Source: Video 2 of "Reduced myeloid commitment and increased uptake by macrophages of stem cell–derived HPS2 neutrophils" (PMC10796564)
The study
HPS2 is a rare inherited disorder with low neutrophil counts, caused by mutations in AP3B1 (a subunit of the AP-3 protein-sorting complex). The authors grow neutrophils from induced pluripotent stem cells (iPSCs) of a patient and a healthy donor and compare them.

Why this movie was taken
It is the patient-line half of a pair; the other movie uses the healthy line, WT-30. Patient-line cells (HPS2-90) at day 25 of culture, still maturing towards neutrophils, were stained with CellTracker Red and added 3:1 to macrophages grown from healthy-donor blood monocytes with M-CSF. Red: HPS2-90 cells. The macrophages are unstained and seen only in the grey transmitted-light image. Single panel, live widefield microscopy, 40x, 37°C. Filming began within 5 min of mixing; the caption gives 180 min of co-culture, but a figure legend says one image per minute for 2 h, so the frame interval is unsure. No clock or scale bar is visible.

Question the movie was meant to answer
How do the patient-line cells behave towards each other and towards healthy macrophages over time?

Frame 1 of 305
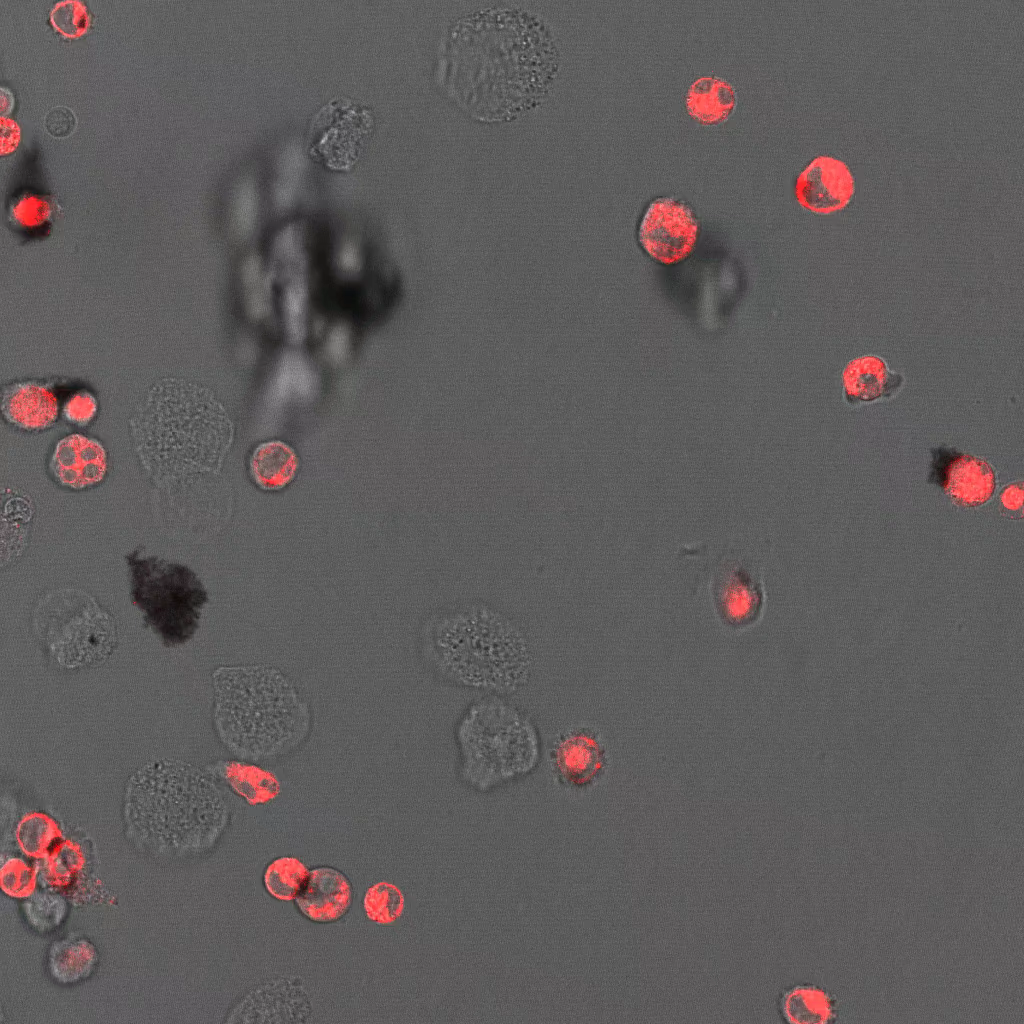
The system pairs maturing HPS2 neutrophils with healthy macrophages, the phagocytes that normally clear aged or dying neutrophils. In healthy tissue, a dying neutrophil exposes "eat-me" signals such as phosphatidylserine, and macrophages engulf it before it leaks its granule proteases. AP-3 sorts cargo into lysosome-related organelles, and its loss disturbs neutrophil granules. The movie asks whether patient cells move, cling to or engulf one another, die, or are taken up by macrophages, any of which could bear on the low neutrophil counts.

At the start, the macrophages lie spread and granular on the substrate, without obvious dye inside most of them. Most patient cells are still rounded and separate. CellTracker fills their cytoplasm and leaves dark areas that are probably nuclei: some large and single, and in one cell four round profiles, which could be nuclear lobes, separate nuclei or vacuoles. That variety fits a culture of mixed maturity. One elongated patient cell lies against two macrophages, so contact has begun, but engulfment is not evident. Other patient cells touch in pairs, and one cluster sits beside a ragged, dye-speckled patch, which could be cell fragments or the thin, flattened edge of a spread cell. A patient cell with a knobbly edge may be blebbing; a still frame cannot establish death. The black clumps are probably debris.

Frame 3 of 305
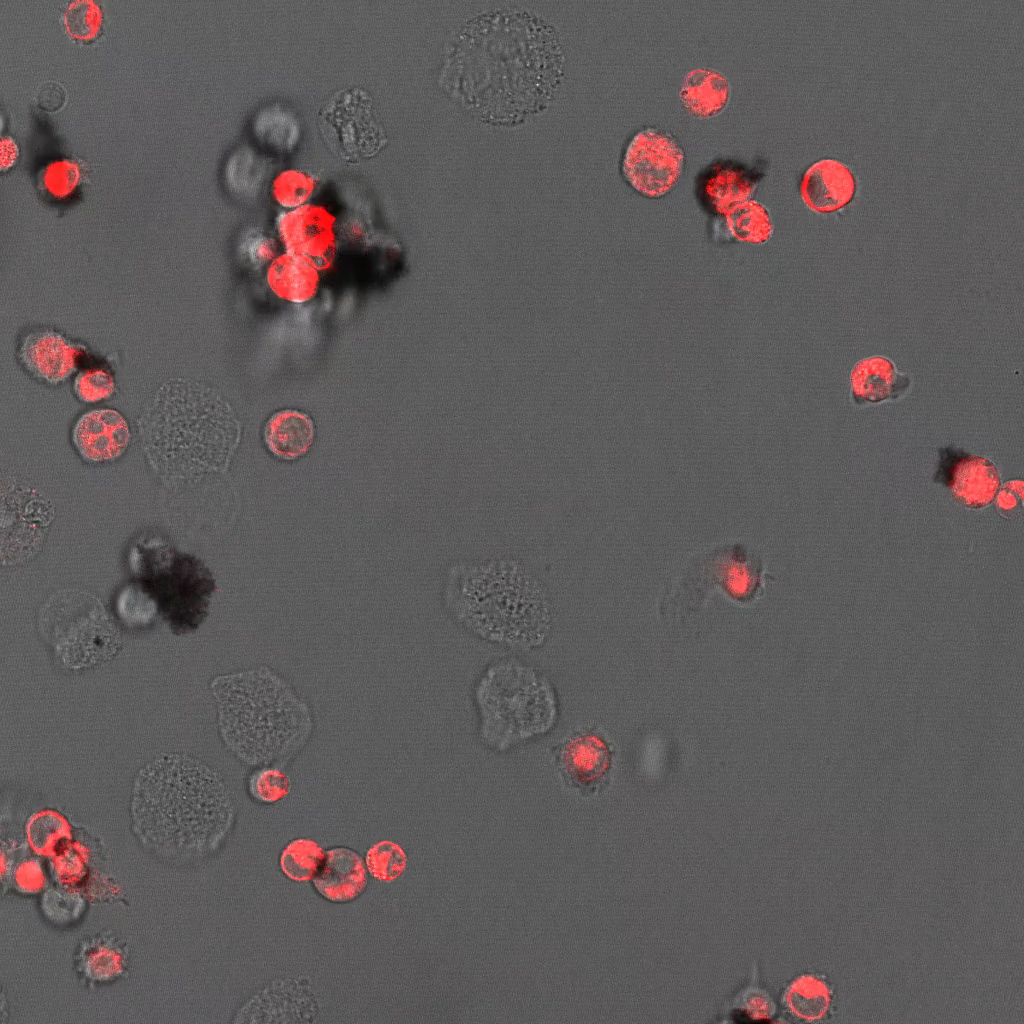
The co-culture is still settling. A suspended clump of patient cells sinks beside a macrophage, and several brightly labelled members come into focus already packed together, so this group most likely clumped before it landed. The dye in them was invisible while the clump was out of focus, so blurred grey cells cannot be called unlabelled. A second pair lands with dark material attached.

The elongated patient cell rounds up within a frame, losing contact with the lower macrophage but staying against the upper one. It may have retracted its cortex, although movement during imaging could have stretched its earlier shape. I see no engulfment.

Several rounded cells, including the four-profile cell now almost touching a macrophage, shift in roughly the same direction, which suggests passive drift more than chemotaxis. The two central macrophages move together farther than most of their neighbours, so contrary to my first note, not all are firmly attached. The knobbly patient cell keeps its rough edge without breaking up.

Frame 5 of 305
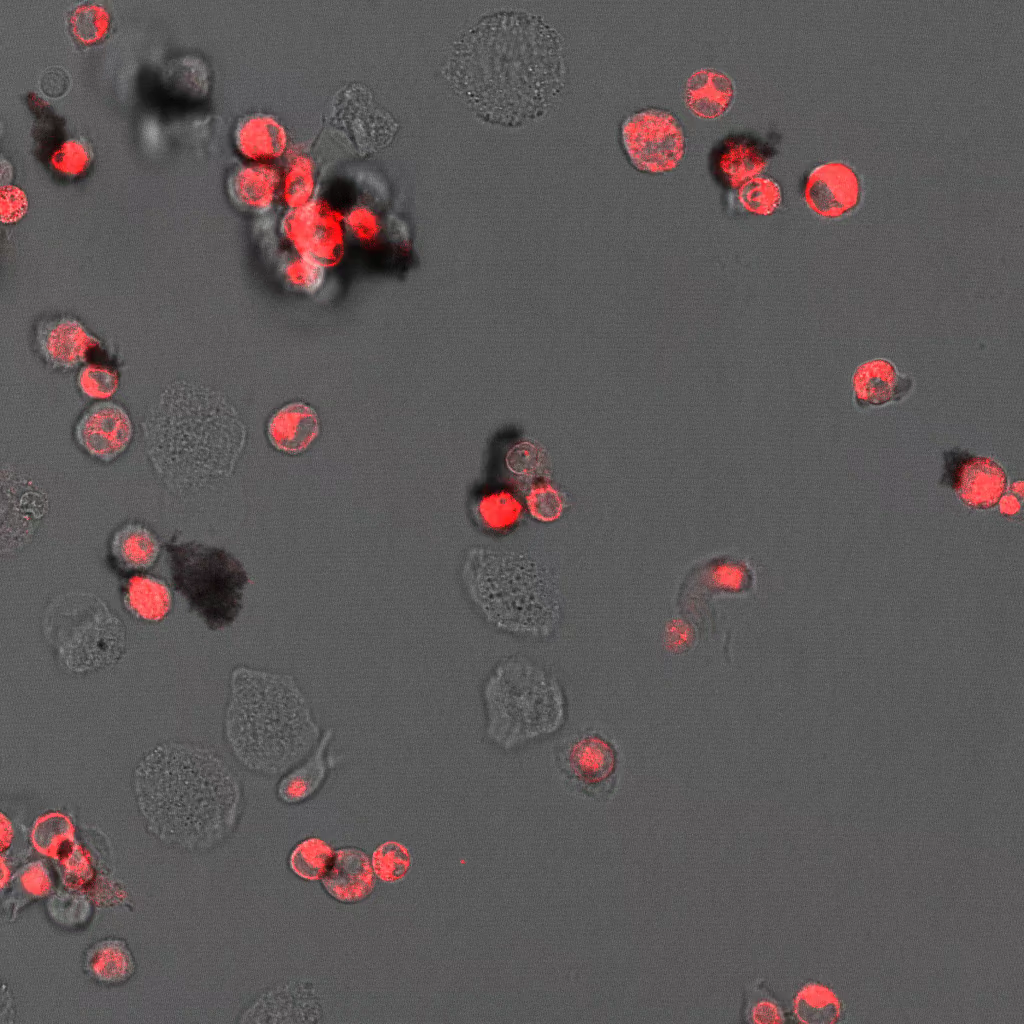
One patient cell beside the lower-left macrophages is actively remodelling: the cell that had rounded up stretches again within two frames, laying a thin process along the macrophage's edge. Its return to an elongated shape favours repeated extension and retraction, probably actin-driven, over the imaging distortion I considered earlier. Its dye lies in a small patch, partly because the focal plane cuts the cell unevenly. It stays outside the macrophage, so this is contact, not uptake.

Just below, a lone patient cell has closed the gap to a touching pair and sticks, the first patient-cell contact formed in view. All three were drifting together, so collision in the flow followed by adhesion is likelier than attraction. Elsewhere the large clump brings more labelled cells into focus, and three already joined patient cells land above the central macrophages. The small macrophage beside the large clump now has a fine strand pointing toward it, perhaps a probing filopodium or a tether.

The knobbly cell's edge looks smoother, with a thin skirt, which weakens the blebbing reading. The four-profile cell's pattern also changes, probably through rotation or focus, leaving nuclear lobes unproven.

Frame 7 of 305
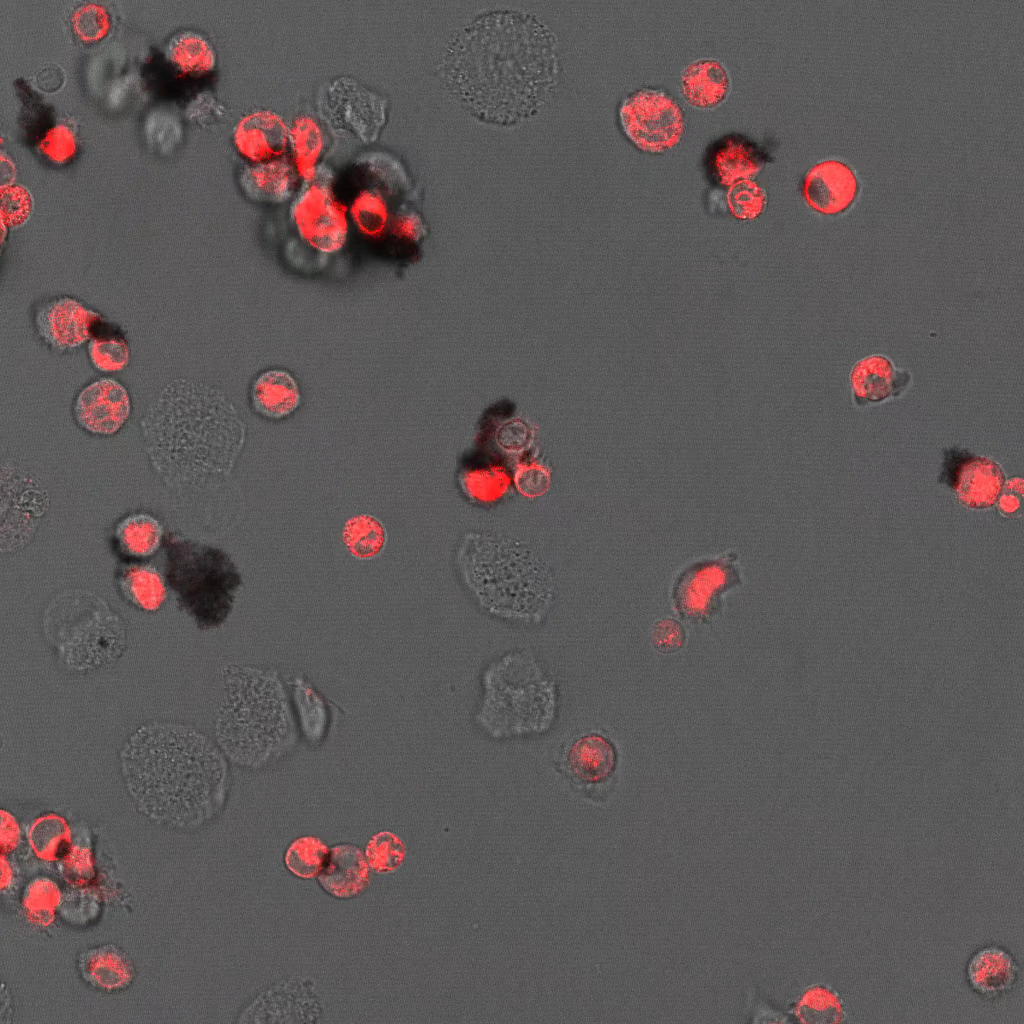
Some patient cells are now crawling like amoebae. The elongated cell beside the lower-left macrophage follows the process it laid down, its body advancing along the macrophage's margin farther than the macrophage itself shifts. This supports active migration, probably by actin-driven protrusion and contraction at the rear. Only a streak of CellTracker remains visible, perhaps because little of the flattened cell lies in focus; leakage is not established. It remains outside the macrophage.

In the large clump, one patient cell stretches beside the small macrophage, then becomes a teardrop with its broad end toward that macrophage and a narrow neck toward its clump-mates. It may be pulling free, but two frames cannot show attraction. The macrophage's strand is no longer clear, so I cannot call it a lasting tether. Right of centre, another patient cell shortens from a trailing arc into a compact crescent with a ruffled edge.

Rounded cells still drift and arrive. The four profiles reappear in the multi-profile cell, suggesting stable internal structures seen at changing angles. No uptake is evident.

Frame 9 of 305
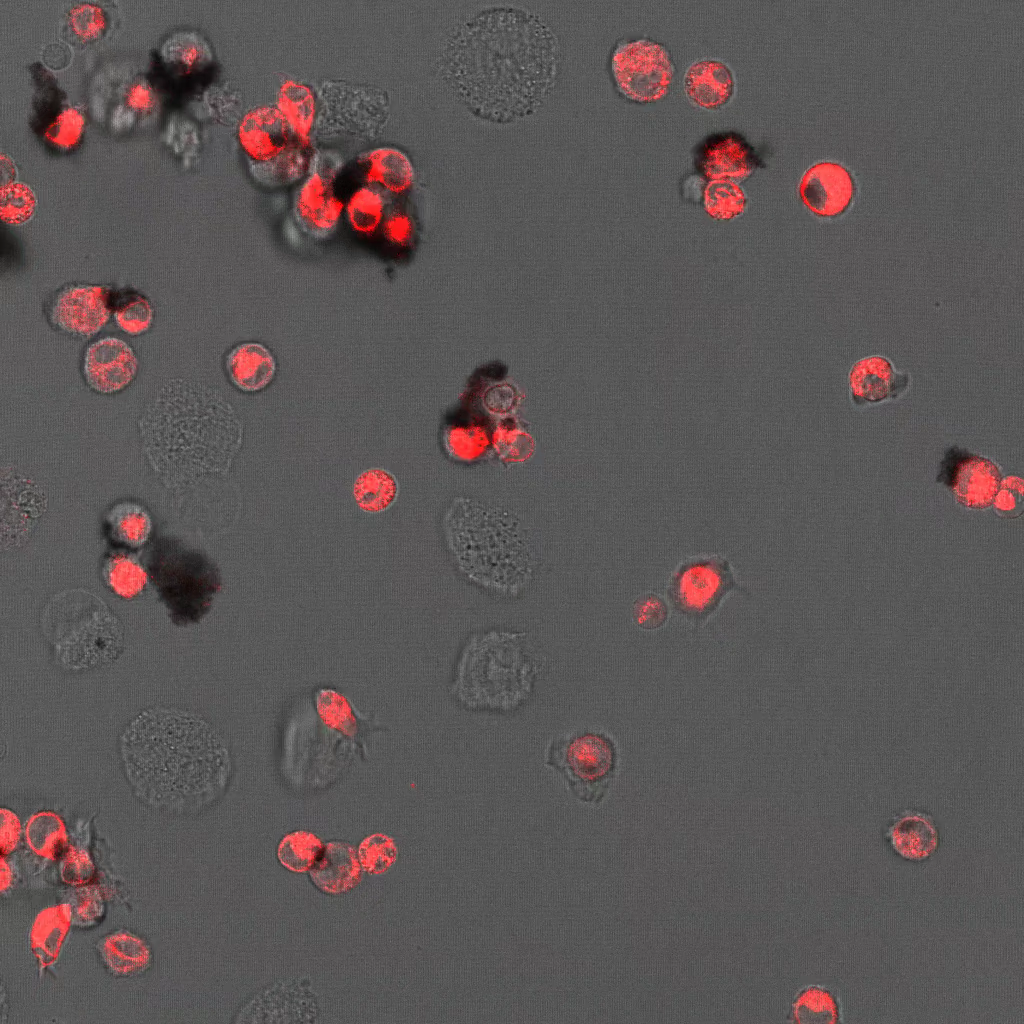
Patient cells are polarising and crawling more widely, and one patient-macrophage contact is changing both partners. The cell beside the lower-left macrophages regains a dye-filled body, then branches the thin processes at its opposite end. The dye's return supports focus and flattening, rather than leakage, as the cause of the earlier streak. Its macrophage separates from the larger neighbour, turning smooth and blurred, perhaps because it has loosened from the substrate and tilted. The patient cell may be pulling it, or the macrophage may be moving itself; I see no engulfment.

The teardrop cell in the large clump slides along the small macrophage, keeping its clump-mates and a ruffled tip. In the lower-left cluster, a round patient cell elongates, with spiky processes at its free end, probably beginning to pull away.

The multi-profile cell drifts away from its nearby macrophage, so that proximity was not capture. One rounded cell travels much farther from the lower right, probably carried or rolling because no clear front-rear axis appears.

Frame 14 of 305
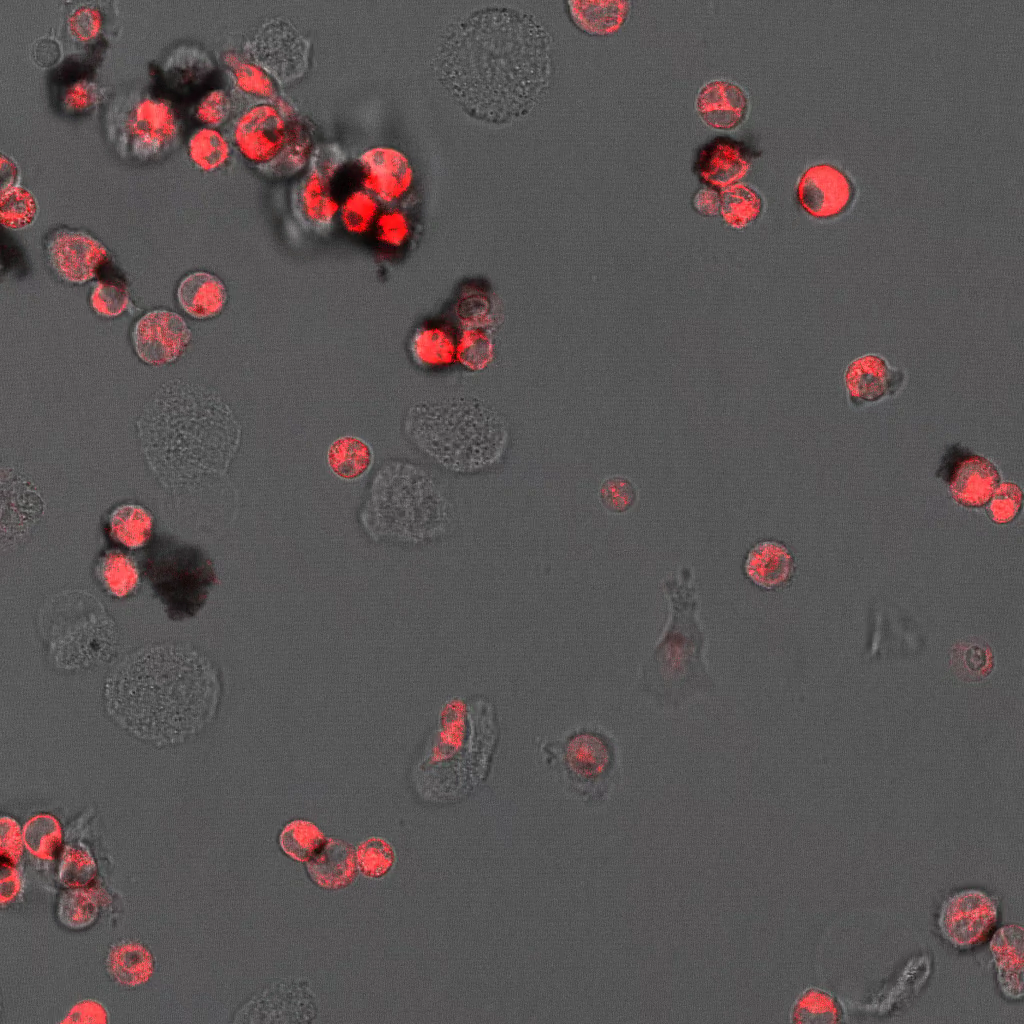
Two patient cells now travel with macrophages. The lower-left pair goes about two patient-cell diameters in five frames, away from its previous neighbourhood, while the nearest rounded cells hardly move and those farther off drift another way, so drift is a poor explanation. The macrophage tilts, flattens again and regains its granular texture, while the patient cell ends over its body, its dye broken into patches. The motile patient cell may be towing a loosely attached macrophage, but the macrophage sometimes leads. Dye inside the macrophage's outline could mean overlap or early uptake; I see no enclosing cup. In the large clump, the teardrop cell also stays against its small macrophage as that macrophage moves around the clump.

The lower-left cluster's elongated cell does pull free, then rounds up. The crescent cell right of centre spreads into a broad front with a knobbly tail, its dye fading probably because it is thinner or out of focus. The lower-right rounded cell continues in a steady line, consistent with being carried.

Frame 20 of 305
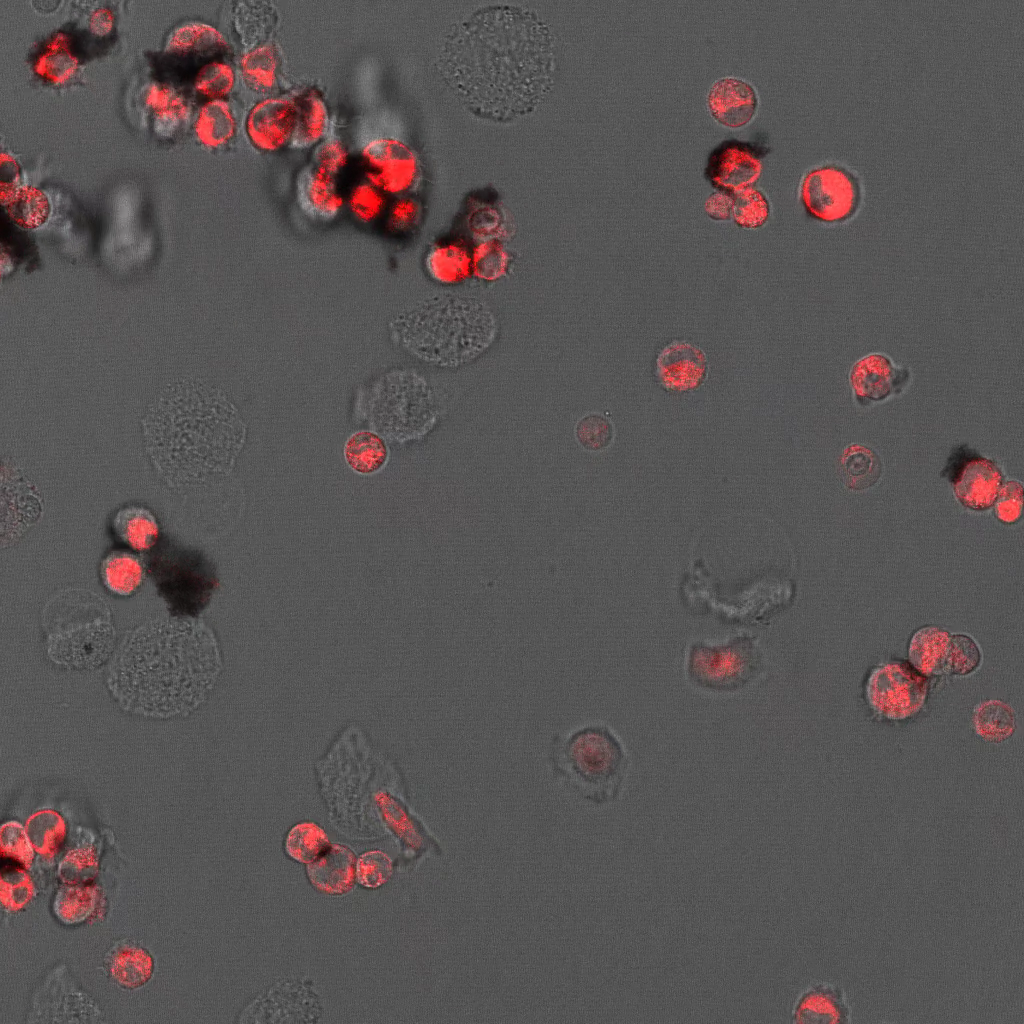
The patient cell travelling with the lower-left macrophage remains motile rather than being swallowed. It leans out past one side, lies over the macrophage's body, then ends stretched along the opposite flank with a tapered tip beyond it. That path weakens the early-uptake reading I left open and favours crawling across its surface; the pair now abuts three joined patient cells.

A fast unlabelled cell, probably a macrophage, crawls in from the lower right with a thin, rounded lamella ahead of its granular body. It meets the former crescent cell, overlaps it briefly and moves on, leaving that patient cell compact but intact. The patient cell had left a knobbly tail piece behind, probably where its rear failed to release; the macrophage now covers that spot, though uptake is unproven.

A round patient cell touches the lower central macrophage and stays attached as the macrophage slides past, without a visible cup. Both central macrophages shift the same way as many loose cells, so passive drift may contribute.

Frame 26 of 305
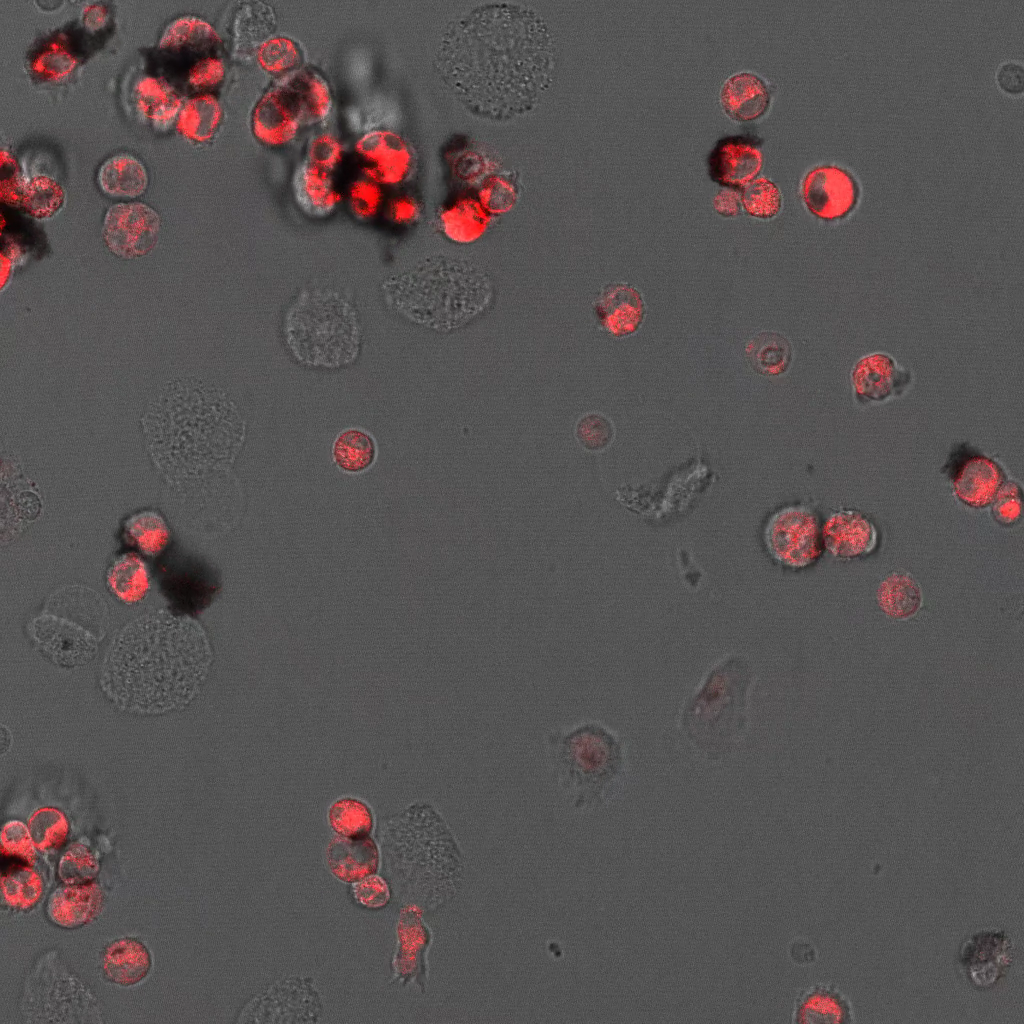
The patient cell travelling with the lower-left macrophage crosses it and climbs off, the clearest evidence yet against uptake. It rounds up over the macrophage's body, stretches, then leaves from the far end with its CellTracker-filled body intact and spiky processes at its free tip, probably retraction fibres or filopodia. Its opposite end still touches the macrophage, while the three joined patient cells stay pressed against that macrophage's flank.

The lower central macrophage crawls away from the round patient cell, which barely moves, so that attachment was brief, correcting my last note. Its upper neighbour hardly follows, favouring active crawling over drift.

The fast macrophage advances behind its broad lamella, which now reaches a small, dim patient cell. A fragment lies exposed near where the tail piece was covered, so that piece was probably passed over rather than eaten. The former crescent cell crawls the opposite way, flattening and dimming again. Two blurred grey cells land and prove labelled, while several rounded cells keep drifting together.

